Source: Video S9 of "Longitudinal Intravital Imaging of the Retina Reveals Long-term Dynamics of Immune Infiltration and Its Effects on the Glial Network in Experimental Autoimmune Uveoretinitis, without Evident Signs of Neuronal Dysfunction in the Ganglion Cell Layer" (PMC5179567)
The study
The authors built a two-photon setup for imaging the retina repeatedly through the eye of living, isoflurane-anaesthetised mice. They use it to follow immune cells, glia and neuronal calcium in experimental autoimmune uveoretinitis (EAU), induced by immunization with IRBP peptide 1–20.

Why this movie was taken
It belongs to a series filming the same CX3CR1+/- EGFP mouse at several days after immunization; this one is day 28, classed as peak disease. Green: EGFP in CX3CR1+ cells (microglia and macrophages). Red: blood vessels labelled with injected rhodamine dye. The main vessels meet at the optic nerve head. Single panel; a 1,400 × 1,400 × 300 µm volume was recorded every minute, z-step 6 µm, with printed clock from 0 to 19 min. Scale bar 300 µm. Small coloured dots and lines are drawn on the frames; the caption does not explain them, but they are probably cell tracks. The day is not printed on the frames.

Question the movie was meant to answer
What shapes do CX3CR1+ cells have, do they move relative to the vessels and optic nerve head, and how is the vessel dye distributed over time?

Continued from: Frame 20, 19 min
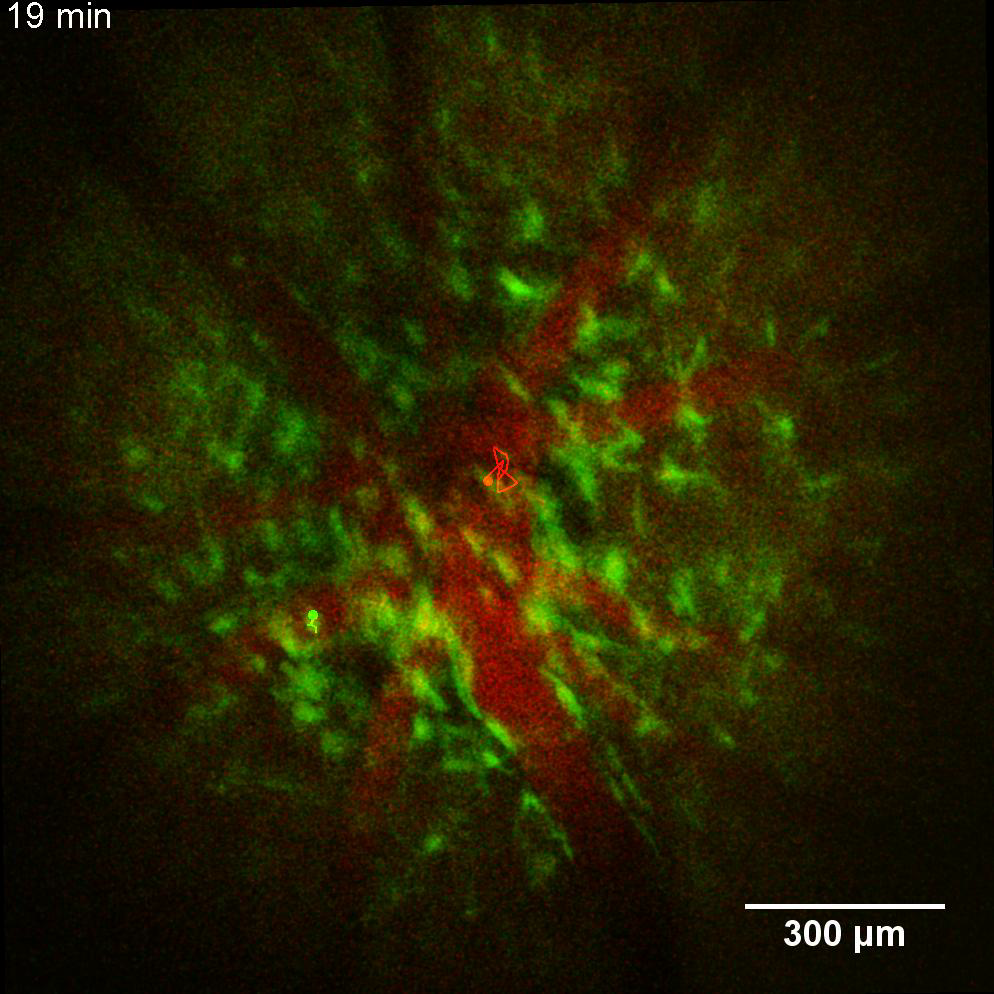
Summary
At peak EAU, autoreactive T cells drive the retina to activate resident microglia and recruit monocytes through inflamed vessels. CX3CR1-EGFP marks both cell types. Over 19 minutes this population mostly stayed in place: compact or short-branched cells and clusters crowded the nerve head, and elongated cells lined vessels throughout.

A few probably moved. One crossed much of the widest trunk between 0 and 6 min, about 85 µm at roughly 14 µm/min. After its track ended, an EGFP spot reached the opposite wall at 7 min, rested there until 10 min and was gone by 12 min. An unmarked second cell moved along the trunk toward the nerve head at about 18 µm/min from 3 to 7 min. A third track wandered near the nerve head within about 70 µm, but its later steps may be jumps between settled cells. A fourth ended about 25 µm from its start. The trunk speeds resemble patrolling monocytes elsewhere (PMC5742122).

Rhodamine in vessels fell steadily from 3.9 to 2.1 times tissue, without a local pool.

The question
The movie answers partly. Shapes are clearest: at 0, 6 and 19 min, CX3CR1+ cells form elongated perivascular strands, stout cells and clusters, and most hold position relative to vessels and nerve head. Movement of a minority rests on the marks, plus EGFP spots visible without marks in the trunk at 3–7 min and at its wall at 7–10 min. No cell is seen passing through a vessel wall, and the view cannot separate inside from outside. Rhodamine outlines vessels at 0 min and fades from the first minutes. The tissue haze at 15–19 min comes with rising noise and EGFP spill in the same channel, so it probably reflects display gain. Rapid focal leakage is not evident; slow leakage remains possible.

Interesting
First, two cells on the same trunk move at similar speeds in diverging directions, one across it and one along it. In large vessels patrolling monocytes mostly travel with the flow (PMC8485030), so the crossing cell is unusual; perivascular or vitreous cells would look similar. That both spots move is fairly certain, their position in depth is not. Depth-resolved imaging at faster intervals, with labelled endothelium and LFA-1 blockade, would test this.

Second, perivascular cells line the widest trunk and its neighbours more heavily than several vessels on the opposite side of the nerve head. Veins attract CX3CR1+ cuffs and can dilate in EAU (PMC4336748), so this could reflect vein-selective adhesion; the trunk is about 90 µm wide. The unevenness is fairly certain, its cause is not. Flow direction, ICAM-1 staining and earlier diameters of the same vessel would help.

Third, rhodamine fades while EGFP stays steady, most in the widest trunk and the left-hand branch and least in some upper branches. Vessel contrast also falls in the companion day 7 film, before disease onset, so clearance from blood is the simplest cause and the fade is not a sign of disease. Altered perfusion, focus or diffuse leakage could add to the unevenness. The fading is certain, the cause of its unevenness unknown. Large and small dyes at fixed gain, in healthy controls too, would separate these.

